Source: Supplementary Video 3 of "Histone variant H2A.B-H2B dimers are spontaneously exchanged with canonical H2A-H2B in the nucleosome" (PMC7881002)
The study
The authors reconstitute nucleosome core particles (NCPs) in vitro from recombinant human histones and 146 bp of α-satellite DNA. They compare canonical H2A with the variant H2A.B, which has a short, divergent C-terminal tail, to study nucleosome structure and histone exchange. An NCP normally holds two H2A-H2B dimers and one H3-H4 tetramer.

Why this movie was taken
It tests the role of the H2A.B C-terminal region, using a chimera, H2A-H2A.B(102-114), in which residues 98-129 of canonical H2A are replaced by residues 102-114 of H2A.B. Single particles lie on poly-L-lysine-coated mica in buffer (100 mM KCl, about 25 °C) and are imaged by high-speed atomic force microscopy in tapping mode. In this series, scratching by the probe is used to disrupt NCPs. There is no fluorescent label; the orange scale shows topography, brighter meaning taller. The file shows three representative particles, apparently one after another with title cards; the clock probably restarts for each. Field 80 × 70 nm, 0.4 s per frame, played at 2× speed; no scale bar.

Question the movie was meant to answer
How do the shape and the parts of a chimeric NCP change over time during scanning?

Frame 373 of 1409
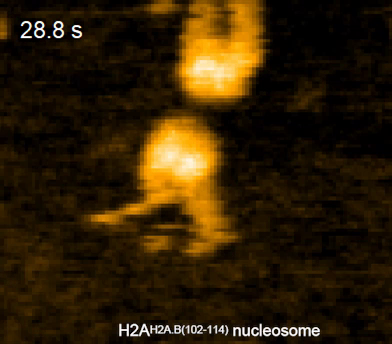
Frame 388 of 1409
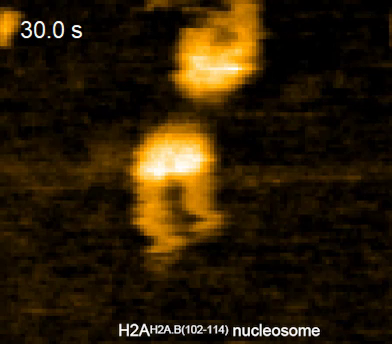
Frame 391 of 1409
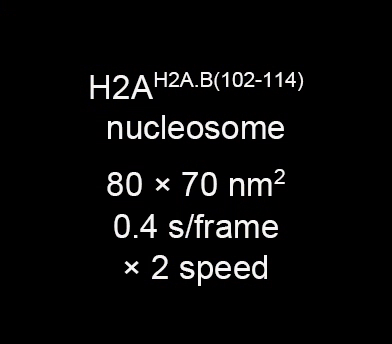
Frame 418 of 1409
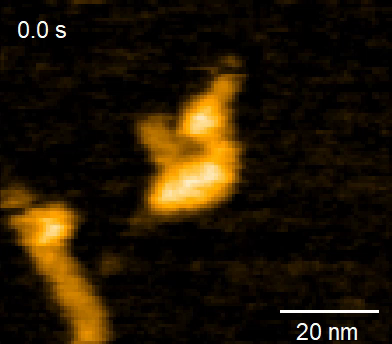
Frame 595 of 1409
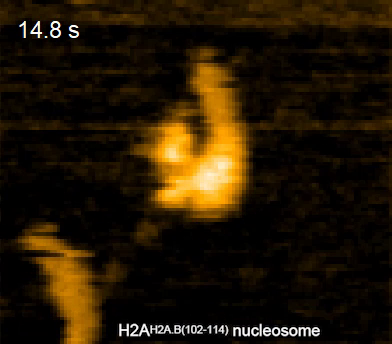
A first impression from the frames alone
A histone body hops between the two DNA arms and may bridge them. Seen: the globule is on the long arm at 2.0 s, on the opposite arm at 5.2 and 8.8 s and on the long arm again at 12.0 s; the notes place it on the inner side at 3.6 s. At 14.8-15.2 s the body on the short arm and low material toward the long arm enclose a small hole, as if both arms were touched. Known: multivalent basic proteins can move by intersegment transfer when two DNA segments are close. Inference: the open hairpin holds its arms about 10 nm apart, so it may act as a cage that retains a dimer by handing it from arm to arm. This would make opening separable from loss.

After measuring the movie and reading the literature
Histone globule switches between two nearby DNA arms
On one of three filmed chimeric nucleosomes, a small globule, probably a pair of histones, appeared to switch from one DNA arm to the other three times in about 12 seconds; the film does not show that it bridges the arms or that the open shape traps it.

The tests that would prove a hand-over or a cage are missing. My ring-closure measurement with bare arms as control failed to run, conservation of material could not be resolved, and force, scan direction and straight-DNA controls cannot be tested in this movie. What remains is a small, clear observation: 3 switches in 1 of 3 chimeric particles.

When a nucleosome opens, its outer histone pairs can stay on the DNA arms. In the second particle one globule sits on the long arm for 10 scans, the short arm for 19, the long arm for 2, and the short arm for 12. Arm brightness is strongly opposed (r = -0.79), and 43 of 43 scans before a second globule arrives have exactly one arm loaded at the main thresholds; a looser threshold gives 4 of 44 double-loaded scans. The moves span about 7.5-10 nm (positions), and the vacated arm stays visible.

The simplest reading is one weakly bound body re-caught by the nearer arm. The neighbouring DNA's globule was not the source of the first switch, since it was still there at 4.0 s. But outside globules do dock on this particle: a second is on the long-arm tip by 17.2 s, and a free one at 30.0 s is followed by one on the short arm at 30.4 s. Exchange therefore stays possible, and identity is inferred.

Several points go against the stronger interpretation. The supposed halfway position at 3.6 s is nearly the same as at 3.2 s. The hole at 14.8-15.2 s resembles holes in other scans. Moves lie mainly along the fast-scan axis in an experiment that uses scratching, so the probe may push the globule. Exclusive occupancy ends at 17.2 s, and both arms are empty from about 23.2 s while the hairpin persists.

It is not shown to be special to the chimera. In 1 of 3 canonical H2A particles a globule is at one arm's end, then apart from the DNA, then beside the other arm, favouring release and re-binding; other free globules nearby make identity uncertain. The H2A.B movie gave no clear case but was only sampled.

The paper reports retained dimers and dwell times, and Supplementary Fig. 6 shows dimers leaving and rejoining the first particle; the passages read do not discuss arm switching. The nearest other paper opened, PMC10823521, already describes a freed dimer reattaching to a DNA arm. The back-and-forth repetition on one particle is what is left as new.

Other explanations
1. Probe-driven displacement between close arms (about 50% as a contributor). For: moves along the fast axis, deliberate scratching, cut-off globules in scans (568, 640). Against: both directions occur and stays last up to 19 scans. Needed test: vary force and scan direction; cannot be run here.
2. Dissociation and quick re-binding through solution or mica (about 50%, compatible with the best reading and with 1). For: the single canonical H2A sequence, detached globules in many scans, precedent in PMC10823521. Against: no free globule seen between the arms at any of the 3 switches, though 0.4 s scans could miss it.
3. Exchange with an outside globule (about 20-25%). For: a globule beside the core at 8.8 s (523), a second on the long-arm tip by 17.2 s (625), a free one at 30.0 s then one on the short arm at 30.4 s (778, 784). Against: needs 3 coincident loss-gain pairs. Needed test: labelled dimers.
4. True hand-over touching both arms (about 15%). For: geometry, holes at 14.8-15.2 s. Against: similar holes elsewhere; the tip broadens objects; control measurement failed.
5. Arm motion, not globule motion (about 5%). Against: both arms stay visible and the vacated arm drops to DNA-like brightness.
6. Display or duplicate-frame artefact (under 3%). Against: duplicates removed; states persist over many scans.
The percentages overlap because mechanisms can act together.

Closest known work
Nearest opened besides the source: PMC10823521 (passages), HS-AFM of canonical nucleosomes. Same: a dimer that has left the core can touch the surface, reattach to one DNA arm and slide along it. Differs: 601 DNA with long arms, mica, canonical histones; no repeated alternation between two arms in the passages read.
PMC7881002 (source, opened): same movie; reports retention and dwell, not switching.
PMC10406861 (opening only, not opened): spontaneous histone exchange between nucleosomes.
PMC7362417 (opening only, not opened): modelling of H2A.B unwrapping.
Searches found no direct match; the search covers titles and abstracts only, so this is weak evidence of absence.
Left as new: 3 back-and-forth switches by an apparent single globule on 1 particle.

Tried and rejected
Against or failed:
- Ring closure and arm spacing with bare-arm control: script error, not repeated; no conclusion.
- Conservation of material by integrated brightness: values range about 2.9-4.0 and the known arrival of a second globule (625 on) is not resolved, so the positive control fails.
- Threshold 400 gives 4 of 44 doubly occupied scans instead of 1.
- Halfway state at 3.6 s: rejected.
- Hole as evidence of bridging: not specific.
- Exclusivity after 17.2 s: does not hold.
- Chimera-specific behaviour: not supported; one canonical H2A particle shows a similar single move.
- Arms as a lasting cage: both arms are empty from about 23.2 s while the hairpin persists; whether that globule left or joined the core is unknown.
- Visible neighbour as source of the first switch: rejected; unseen molecules are not.

